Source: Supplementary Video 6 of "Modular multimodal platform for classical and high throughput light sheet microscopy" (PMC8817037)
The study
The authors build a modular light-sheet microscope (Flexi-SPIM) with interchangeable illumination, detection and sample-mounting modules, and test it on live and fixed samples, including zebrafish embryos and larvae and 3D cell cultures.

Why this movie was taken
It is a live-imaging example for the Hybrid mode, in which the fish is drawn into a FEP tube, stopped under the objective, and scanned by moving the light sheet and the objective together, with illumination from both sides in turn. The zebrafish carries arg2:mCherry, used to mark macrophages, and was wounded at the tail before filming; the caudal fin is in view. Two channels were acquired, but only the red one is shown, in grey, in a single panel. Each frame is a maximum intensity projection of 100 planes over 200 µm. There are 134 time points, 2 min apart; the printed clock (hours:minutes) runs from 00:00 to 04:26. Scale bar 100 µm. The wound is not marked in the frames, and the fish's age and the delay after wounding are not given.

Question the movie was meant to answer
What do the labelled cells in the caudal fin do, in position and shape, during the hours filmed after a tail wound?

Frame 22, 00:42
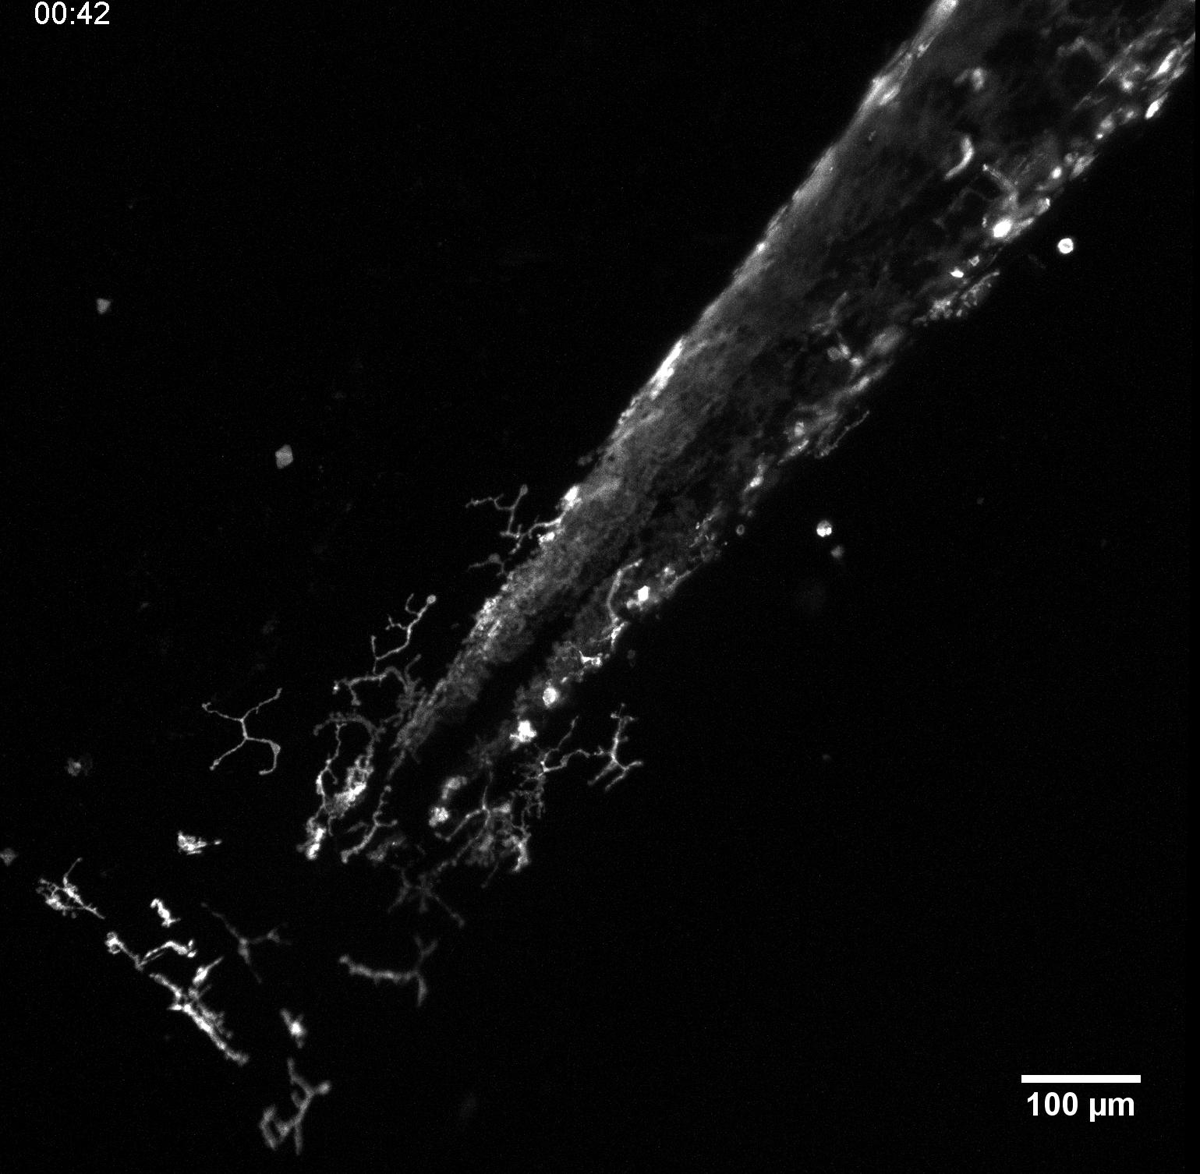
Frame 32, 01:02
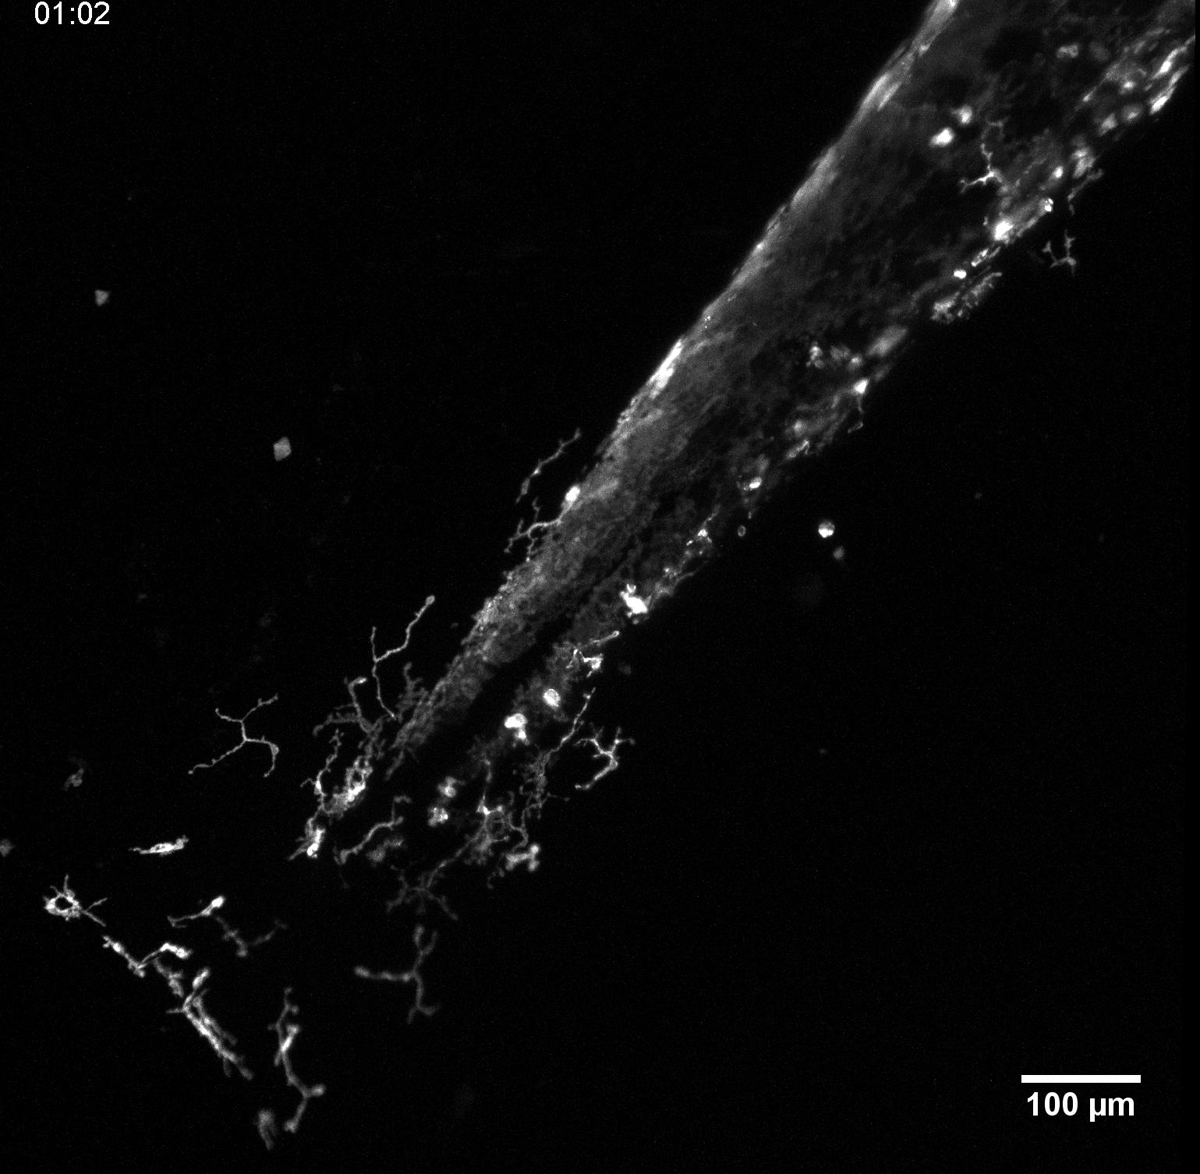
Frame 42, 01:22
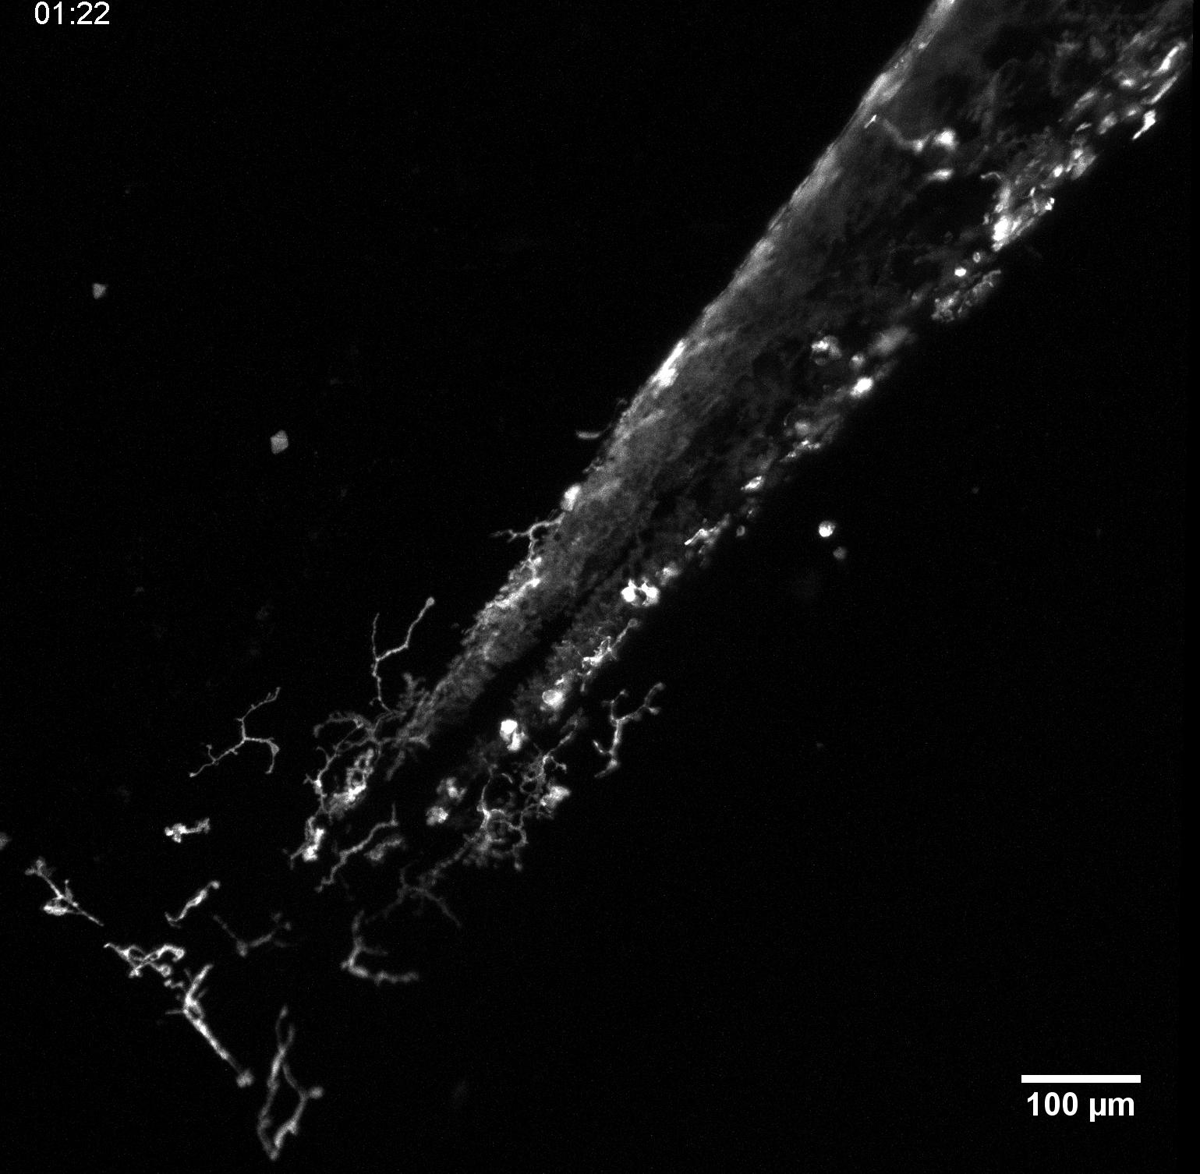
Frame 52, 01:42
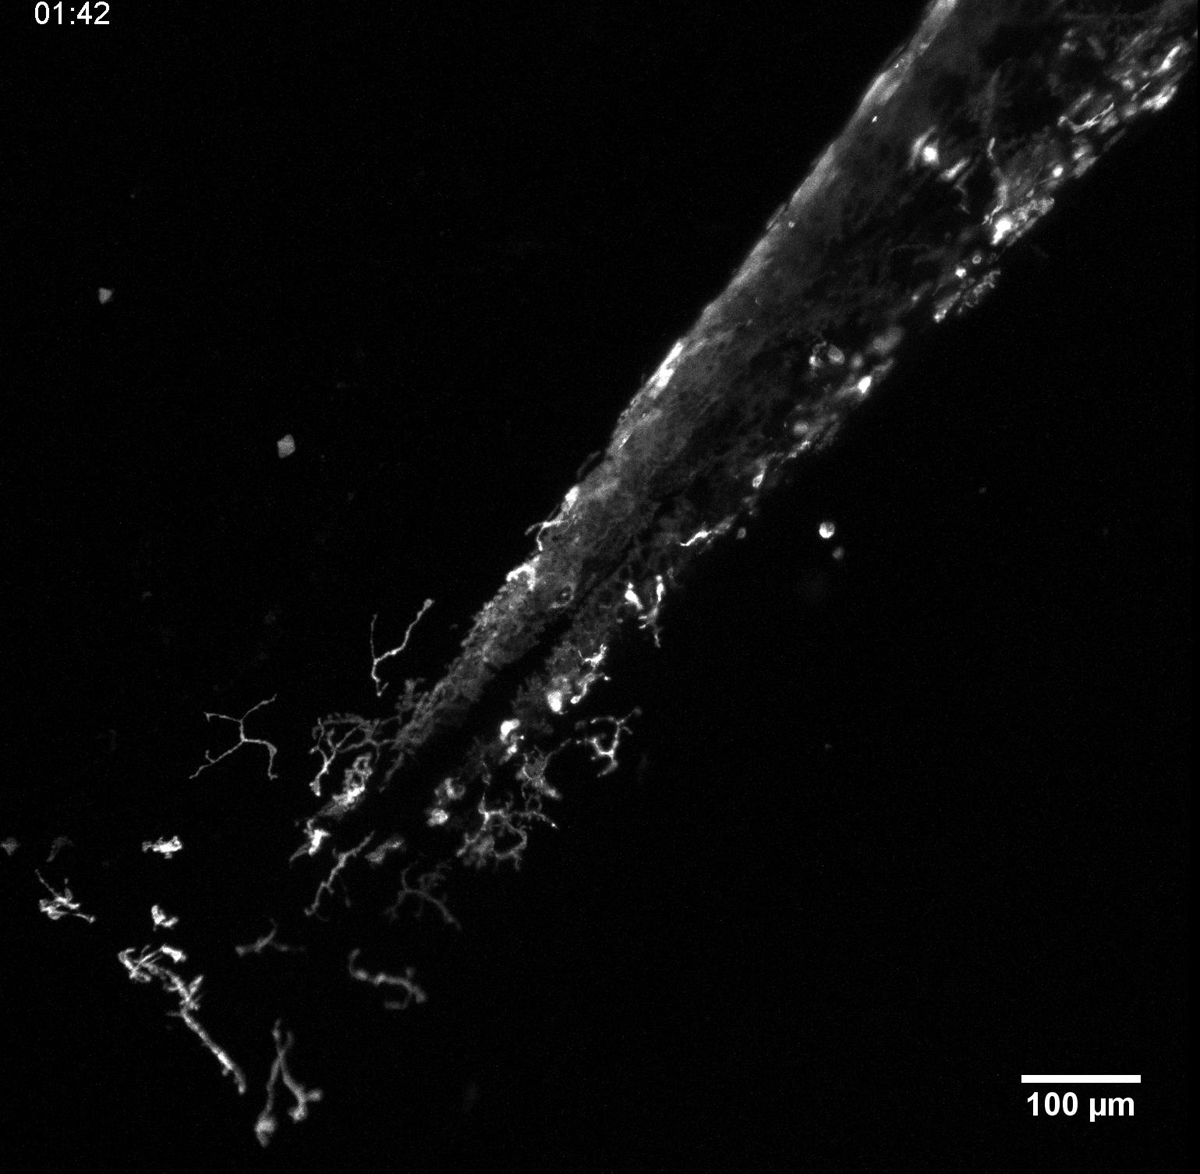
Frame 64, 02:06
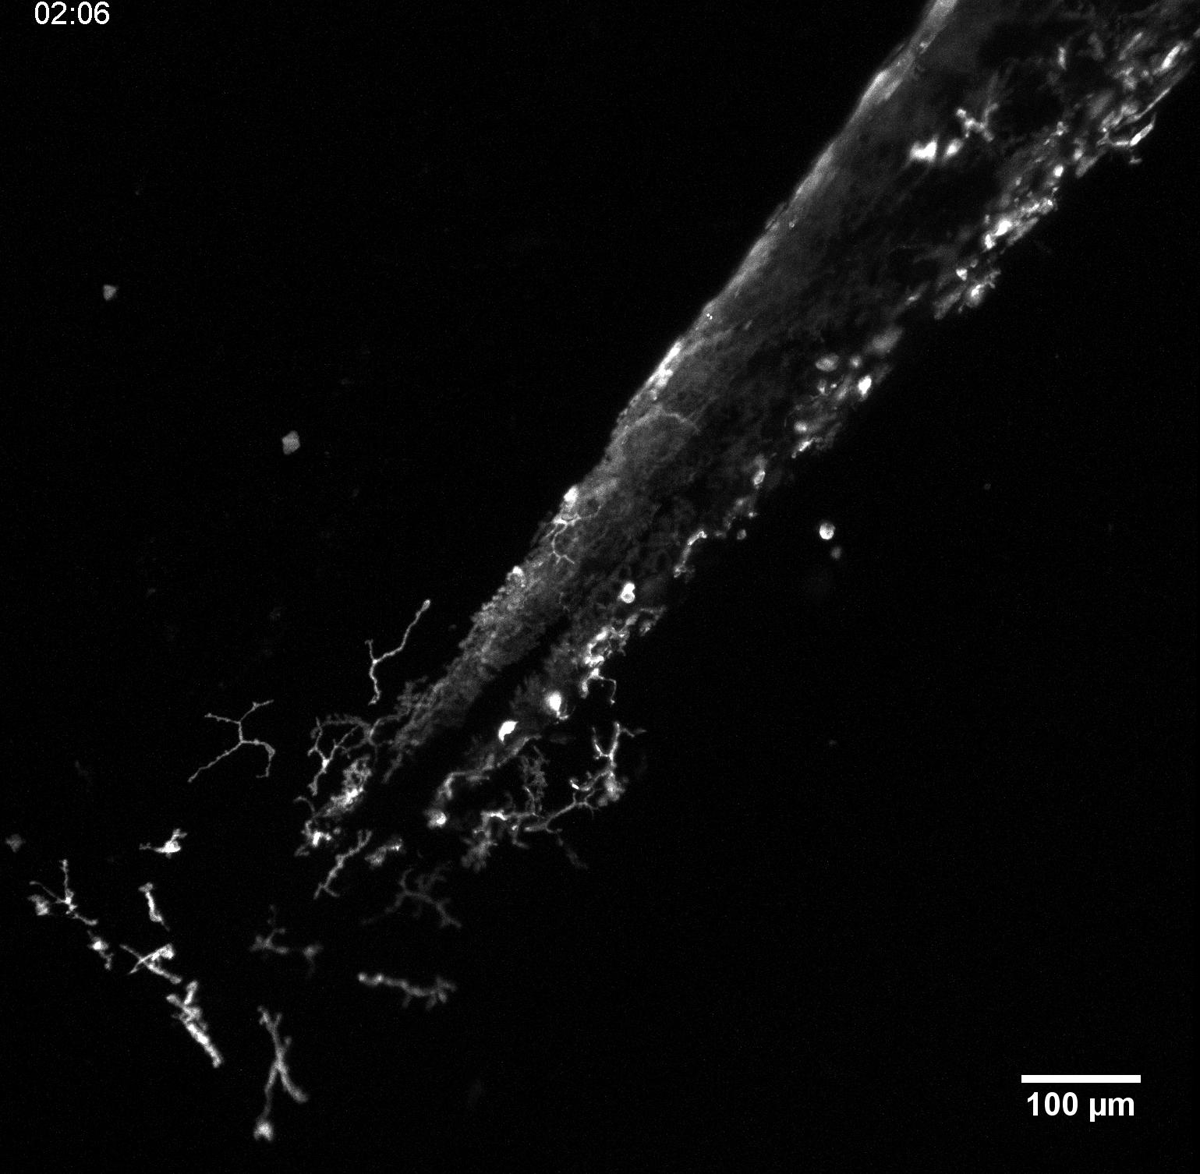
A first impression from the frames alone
A small group of labelled cells gathers and persists in the proximal trunk, around recurring dark centres. Seen: this trunk patch holds no comparably bright body at 00:00. A curved cell is there by about 00:38-00:42, a bright body by 00:52, and two or three bodies from about 01:22 to 04:02. They repeatedly form arcs or a horseshoe around a dark centre, then loosen into slender cells by about 04:10. The notes treated the rings one by one as overlap. Taken together, this is the clearest local accumulation in the movie, and it is not at the presumed wound. Inference: the cells may be attending a shared unlabelled target, such as a dying cell, a small injury from handling, or a vessel or myoseptum niche. Chance overlap in projection remains possible.

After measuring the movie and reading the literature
Three immune cells gather mid-trunk, far from wound
In one wounded young zebrafish, three labelled immune cells came from different directions to an empty patch of the trunk, far from the fin edge presumed to be the wound, stayed close together for about two hours, and then two of them crawled away within minutes of each other; what drew them is not visible.

Macrophages are expected to go to a wound. In this fish three labelled cells gathered elsewhere: in the trunk, well away from the fin edge presumed to be the wound. This is one cluster in one fish, and what drew the cells cannot be tested here, because depth, the second channel and any marker of damage are missing.

The event is real. The patch is almost free of label before frame 17 and well filled by frame 27, with drift under 4 px. Cells enter from the ventral side, the head side and the tail/dorsal side; a fourth touches the group and draws away. Three bodies are present in 49 of 51 frames between 73 and 123.

How unusual is it? Against trunk windows that also began empty, the cluster lasts 71 frames v. at most 9. Wider tests weaken this: 21 v. 18 frames on a coarse grid, and 73 v. 64 over 450 overlapping far windows. Two of the three rival windows I drew hold fragments of the bright dorsal edge, and one holds branched cells. Counting compact bright bodies only gives 71 v. 38, although one far window gains bodies in more frames overall (105 v. 98). It is the longest continuous gathering, not a unique one.

The 'recurring dark centres' need correction. Early gaps move and are crossed (13 of 42 frames at 28-69). Later, one point is never covered and is enclosed by three bodies in 36 of 52 frames, while every other such point scores at most 1. Three slow cells would always enclose some point, so this does not prove a target, and the spot was no darker than its surroundings beforehand. Dark gaps between nested crescents in three sampled frames hint that the cells abut at one depth; that is inference.

Between frames 121 and 128 one cell leaves tailward and one headward. Arrival from several sides, a long stay and near-joint departure best fit attendance on a small local target: perhaps a damaged fibre, a dying cell, or a lateral-line or septum niche. Chance is the main rival.

The paper uses this movie as a demonstration. I found no mention of the group, and Fig. 5K crops it out. The behaviour is a known kind: macrophages visit injured zebrafish muscle fibres in similar numbers, clearing patches in minutes to hours (PMC5031802), and attend neuromasts. What is left as new is one unprovoked example beside a distant wound, worth checking in the original stacks and green channel.

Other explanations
1. Chance meeting of patrolling cells or overlap in projection (about 22%). For: 1 event, post hoc, no z; margins of 73 v. 64 and 21 v. 18. Against: 71 v. 38 for compact bodies; three bodies in 49/51 frames.

2. Mutual attraction without a tissue target (about 10%). For: no object is seen; the fixed centre fits this too. Against: the first cell slows and rounds at the site before the second joins (frames 20-27).

3. Division of one cell (about 2%). Against: separate entries.

4. Artefact (about 1%): drift under 4 px, no duplicates. An axis-aligned background block is seen near the top of the crop late on, away from the cells.

5. Cells pausing in transit to the wound: they stay about two hours, and one of the two leavers goes headward.

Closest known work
Nearest: PMC5031802 (opened in passages), laser-injured zebrafish muscle fibres. Macrophages came within 16.4 ± 11.6 min in 50% of cases; 92% of damaged fibres were visited over 16-20 h; small lesions drew 1.29 macrophages on average, with about twice as many (2.5) in the contrasted group (excerpt cut; larger lesions by my reading). Repair patches went in minutes or persisted for hours. Same: cell number and timescale. Left as new: only that such a gathering appears at a site nobody deliberately injured, during a response to a distant wound; its target is unknown.

PMC7820375 (opened): 1-2 macrophages lie within 25 µm of a neuromast and enter it within 20 min of hair-cell injury; the nearby number does not rise. Here it rises from none to three.

PMC9285731 (opened): after neuromast ablation some macrophages reside for a long while, others patrol or pass. Deliberate injury.

PMC7604347 (opened): macrophage accumulation at, and reverse migration from, heart wounds; comparison with tail-fin wounds.

PMC10163355 (opened): a different arg2 reporter (GFP) marks ionocytes at rest and subsets of neutrophils and macrophages after challenge, so the marker is not macrophage-exclusive.

PMC4920144 (opened): leukocytes in incised larval muscle for about two days.

Ratnayake 2021 (macrophage niche in muscle): seen only as a citation.

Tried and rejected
- Uniqueness: the first control (71 v. at most 9) was too favourable, because only windows that started empty were compared. Wider tests gave 21 v. 18 (37 grid windows), 73 v. 64 (450 far windows) and 71 v. 38 for compact bodies, with one far window ahead on total frames, 105 v. 98. 'Clearest accumulation in the movie' is narrowed to 'longest continuous one'.
- Competition with the wound for responders, and 'moulding' as a fact: withdrawn; neither was measured.
- Dark object at the centre: not supported.
- Single-frame bright streak at the future site in frame 13: considered as a laser micro-lesion. It is 2 px wide, 9 similar hits lie in regions empty of fish, and the first cell was already approaching, so a sensor or cosmic-ray hit is likely. Such hits are rare, so the coincidence in place is noted, not explained.
- First flash detector: 1,751 events, mostly moving cell tips; discarded.
- Faint pre-existing line as a nerve or vessel: early profile ambiguous.
- Step speed 1.3 µm/min: no matched control, not used.

